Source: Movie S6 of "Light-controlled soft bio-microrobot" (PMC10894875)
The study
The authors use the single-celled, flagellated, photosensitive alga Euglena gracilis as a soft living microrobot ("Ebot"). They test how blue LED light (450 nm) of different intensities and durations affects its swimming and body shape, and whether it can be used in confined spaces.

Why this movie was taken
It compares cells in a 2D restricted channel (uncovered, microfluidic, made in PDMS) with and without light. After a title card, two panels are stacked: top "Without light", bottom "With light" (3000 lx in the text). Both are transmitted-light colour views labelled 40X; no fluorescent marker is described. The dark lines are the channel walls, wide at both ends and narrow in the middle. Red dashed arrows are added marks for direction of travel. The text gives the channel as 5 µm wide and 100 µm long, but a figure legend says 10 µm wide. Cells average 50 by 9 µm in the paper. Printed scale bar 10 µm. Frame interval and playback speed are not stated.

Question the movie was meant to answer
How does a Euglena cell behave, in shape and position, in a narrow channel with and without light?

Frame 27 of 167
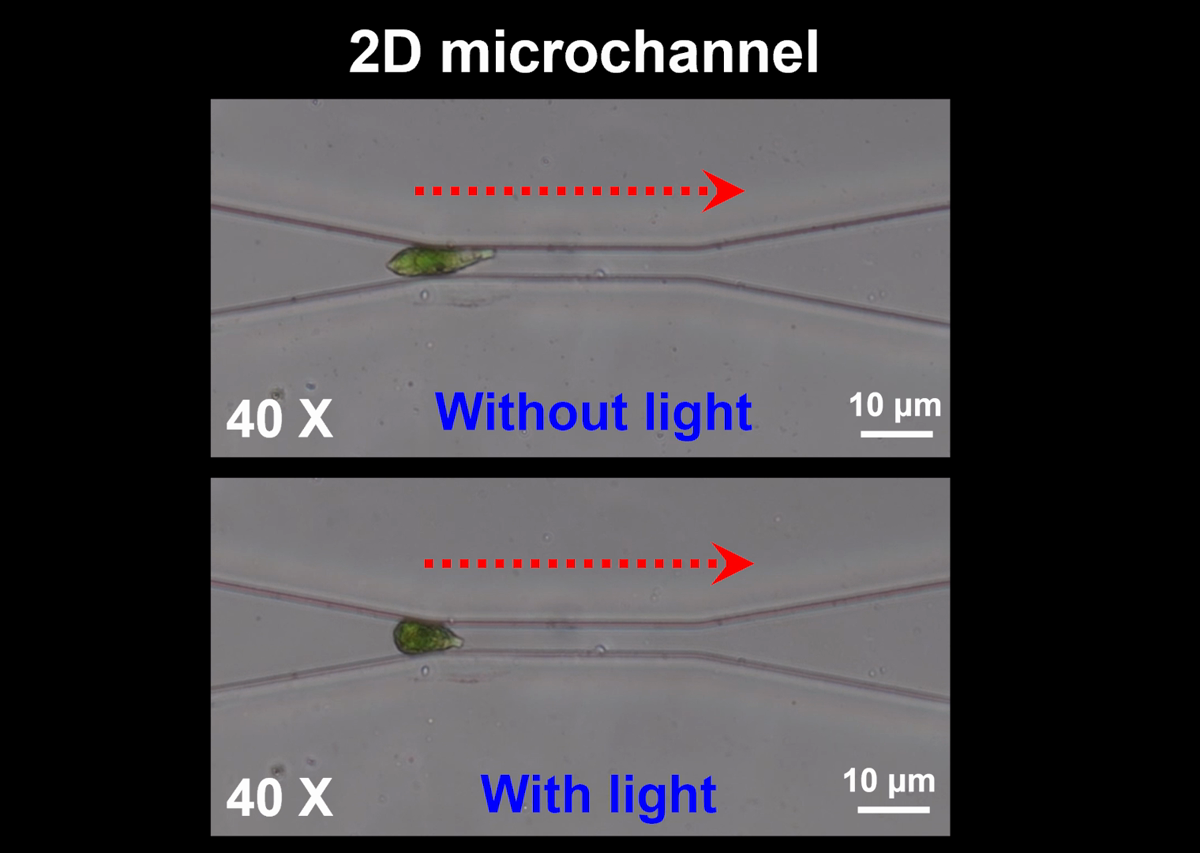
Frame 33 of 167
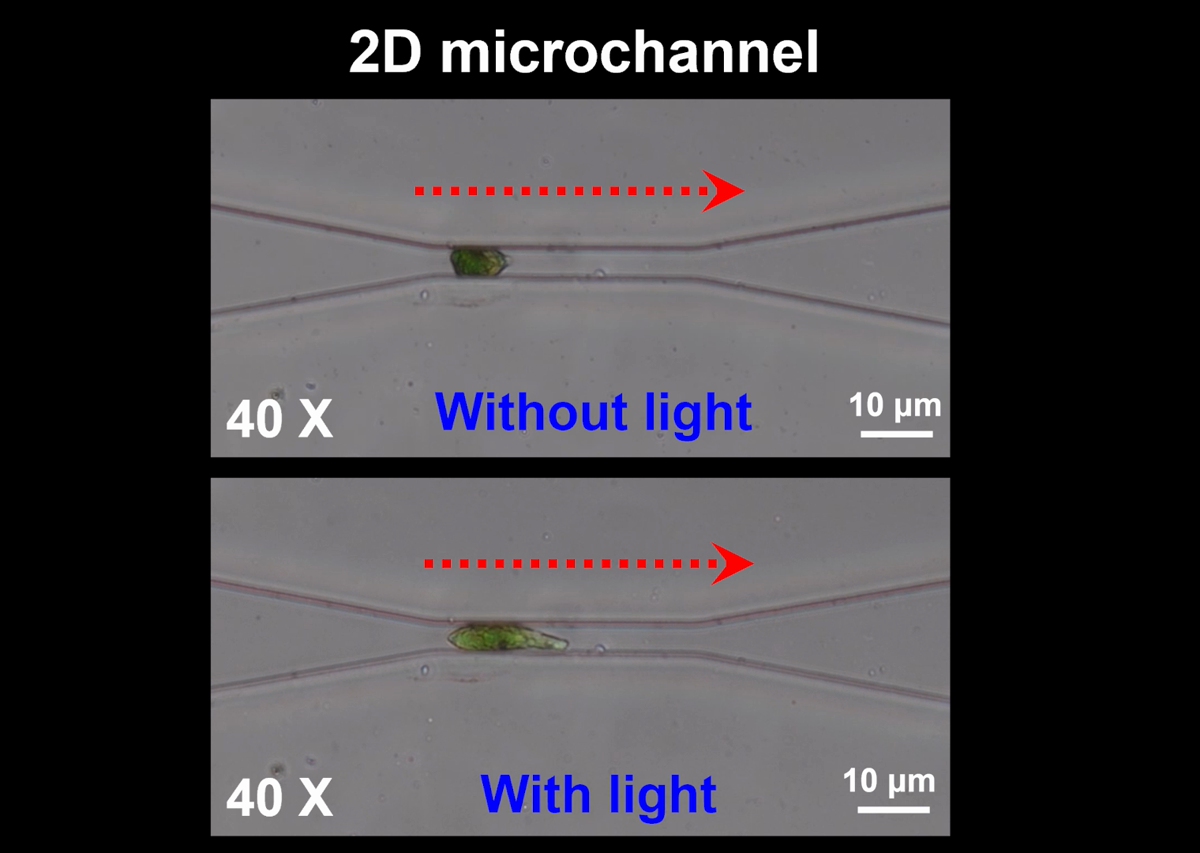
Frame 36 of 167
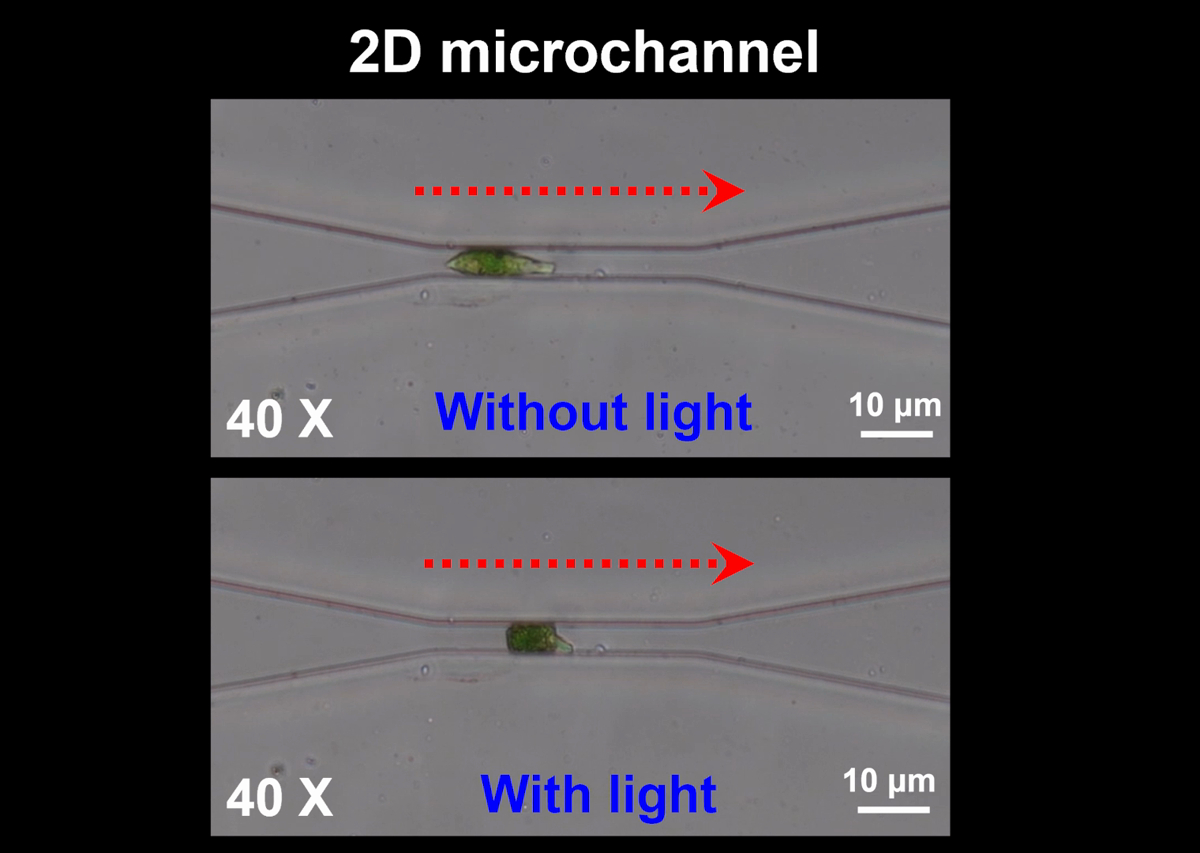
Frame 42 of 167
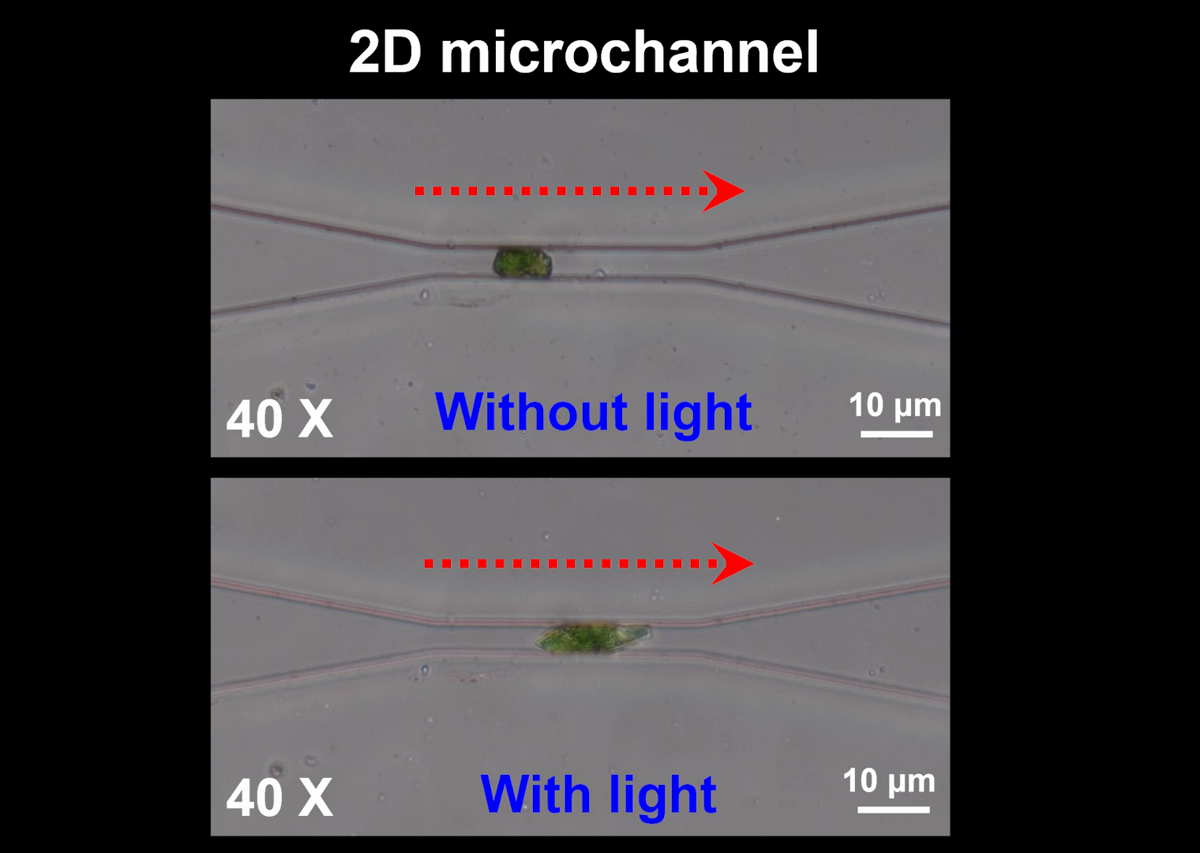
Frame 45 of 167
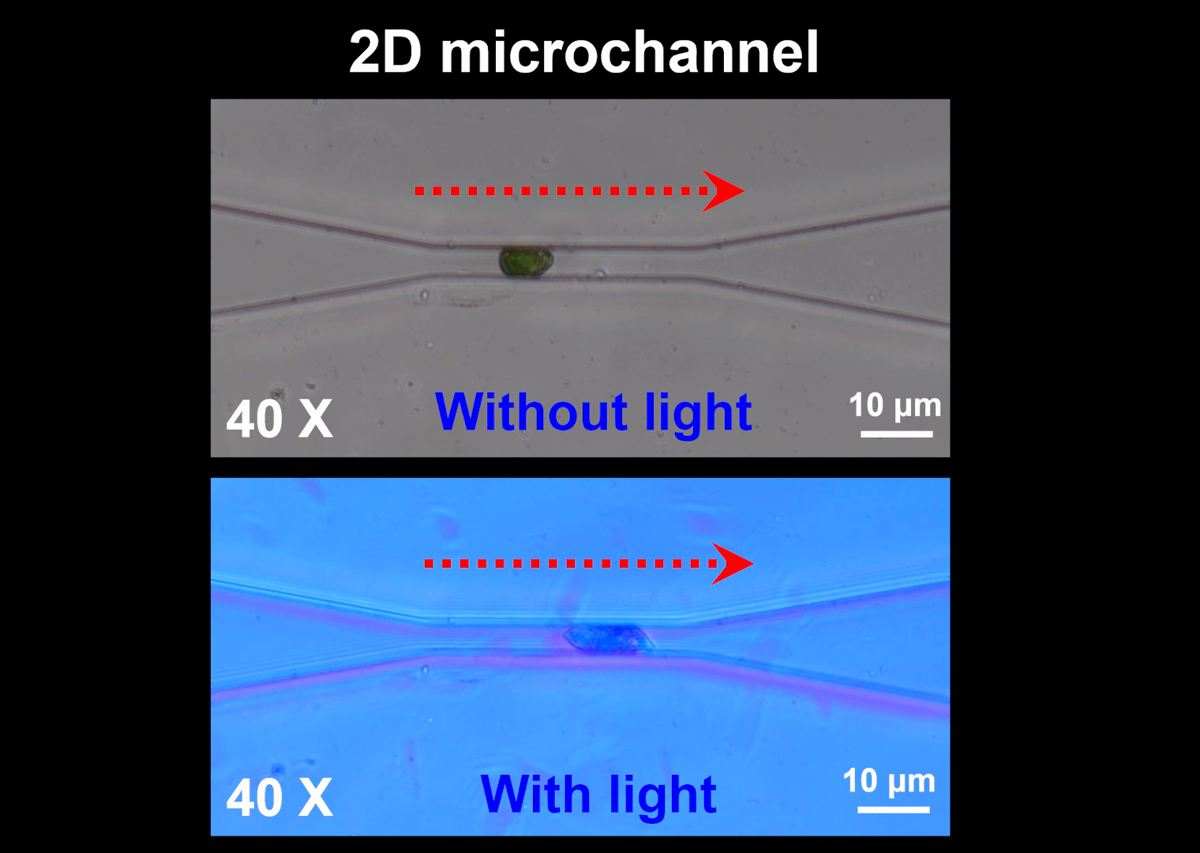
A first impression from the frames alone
Body contraction tracks each blue pulse and reverses in darkness, six times out of six. Seen: the lit cell shortens with every visible pulse (25-26, 34-35, 43-45, 54-55, 68, 74-75). It is still elongated at first sight of the light in five of them, is most compact in the last lit or first dark frame, and is lengthening again about a frame later. Known: blue light raises cAMP in Euglena through photoactivated adenylyl cyclase, and strong light can cause rounding. Inference: light acts as an on/off command for pellicle sliding, with contraction held only about as long as the light lasts. The quick reversal is more informative than the contraction itself, because the unlit cell can also contract.

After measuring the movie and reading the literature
Six blue flashes, six brief Euglena body contractions
One Euglena cell in a narrow channel shortened with each of six brief blue flashes and stretched again within seconds, but an unlit cell did the same unprompted and a second lit cell sometimes did not respond or stretched out under the light, so darkness is not shown to be what releases the contraction.

Euglena can slide the strips of its pellicle and switch between a spindle and a near-sphere. In this movie two cells do so in a channel, one unlit and one given six short blue pulses. No sham pulse, red pulse, random timing or knockdown exists in these movies, so cause cannot be proved.

The observation is there. The lit cell has six deep shortenings in frames 17-90, one per pulse, each at its minimum in the first dark frame by mask; by eye the fourth is already tightest in its last lit frame. Length falls from 93-123 to 59-79 px and is 84-112 px one frame later. Shortening begins in the light. The paper's transit times give about 2.7 s per frame (inference).

Chance alone is a poor account for this cell. The unlit cell contracts 20 times in 151 frames; pulses dropped at random on its extended frames give about three hits of six, and six of six with probability 0.017. An operator watching the cell and choosing when to switch remains a real rival.

Repeats are uneven. In S7 one cell shortens after four of four measurable pulses, two of them judged by rear edge only. In S8 one cell shortens clearly after two of six; two are weak and two show lengthening. Together that is 12 of 16 pulses in three cells. Both of those cells also shorten in the dark without a pulse, so silence between pulses is a feature of one cell only.

The first reader's stronger claim, that light is an on/off command and the quick reversal in darkness is the informative part, does not hold. The unlit cell recovers from its own contractions in a similar time, mean 19 px in the next frame against 26 px. In S8 the front extends under light in frames 133-136, and the cell stays compact for three dark frames after pulse 85. The paper reports return to spindle at 8 s under continued light. The pulses are about as long as that cycle, so the end of a pulse and the natural end of contraction cannot be separated.

The best account is that a blue pulse often triggers a normal contraction cycle that then finishes by itself. The cyclase route, and the authors' channelrhodopsin and calcium route, are both untested here.

The source paper is the nearest known result: it reports contraction and recovery under continuous light. Light-evoked deformation is expected, and pulsed blue light is known to change swimming. What is left as new is a six-pulse record in one confined cell. Fig. 3 was opened; for Fig. S10 only the legend was read.

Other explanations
1. Operator timing (light on when the cell is extended, off once it has rounded), 20%. For: intervals of 6-14 frames are irregular; pulse lengths of 1-3 frames all end at contraction; the unlit cell, when 90 px or longer, goes below 80 px within 3 frames 53% of the time. Against: pulses dropped at random on extended frames of the unlit trace give mean 3.1 hits and 6 of 6 with probability 0.017, but this assumes both cells share a rhythm; the lit cell had 0 of 31 such windows without a pulse. The switching protocol is not described in the passages read. The same test was not run on S7 or S8.
2. True on/off command, contraction held by light and released by darkness, 10%. For: minimum in the first dark frame 6 of 6 by mask. Against: two S8 counterexamples, unlit recovery, recovery under light in S5 and Fig. 3b.
3. Triggered by light-off, 5%. Against: shortening is seen before light-off in 6 of 6 pulses.
4. Spontaneous contractions coinciding with pulses, 3%. Against: circular shift and random-placement tests.
5. Camera, halo or splice artefact, 2%. Against: contracted shape seen in normal grey frames with channel walls fixed.

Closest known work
Nearest: PMC10894875 (source; opened). Same: blue-light contraction and return to spindle. Differs: continuous light. Left as new: a pulse-by-pulse record in one confined cell.
PMC5325543 (opened at keyword passages): repeated blue pulses on E. gracilis, reversible photophobic swimming, altered in PAC knockdown, transient freezing at light-off mentioned. Differs: swimming traces of free cells, not body shape.
PMC6283989 (opened at keyword passages): euglenoid deformation believed to be a reaction to strong stimuli including light or contact, frequent in a maze. Differs: no pulse timing.
PMC11074283 (commentary; keyword passages): repeats light-controlled deformation; no pulse timing there.
PMC13024336 (abstract only): light raises cAMP; no shape.
From memory, not tested: Noselli and colleagues 2019 on Euglena crawling in confinement; a check did not return it.

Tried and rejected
Artefact: blue-frame masks are inflated by a halo, so conclusions rest on grey frames and by-eye lengths. Panel crosstalk: unlit trace not aligned with pulses (rank 27 of 74). A first blue detector missed S7's paler pulses; blue minus red found them. S8 green area and half-perimeter shrink partly because the contracted cell darkens, so the key S8 frames were checked by eye.
Against the reading: S8 pulse 43 (half-perimeter 133->125 px) and 55-58 (121->117, then 108) weak; 133-136 and 162-163 (122->142) lengthening; dark shortenings without a pulse in S7 frame 92 and S8 frames 124-127, 141-142. My first count for S8 (3 of 5) was too generous and is replaced by 2 of 6. S7 pulse 131 out of view. Chance tests on S7 and S8 not run.

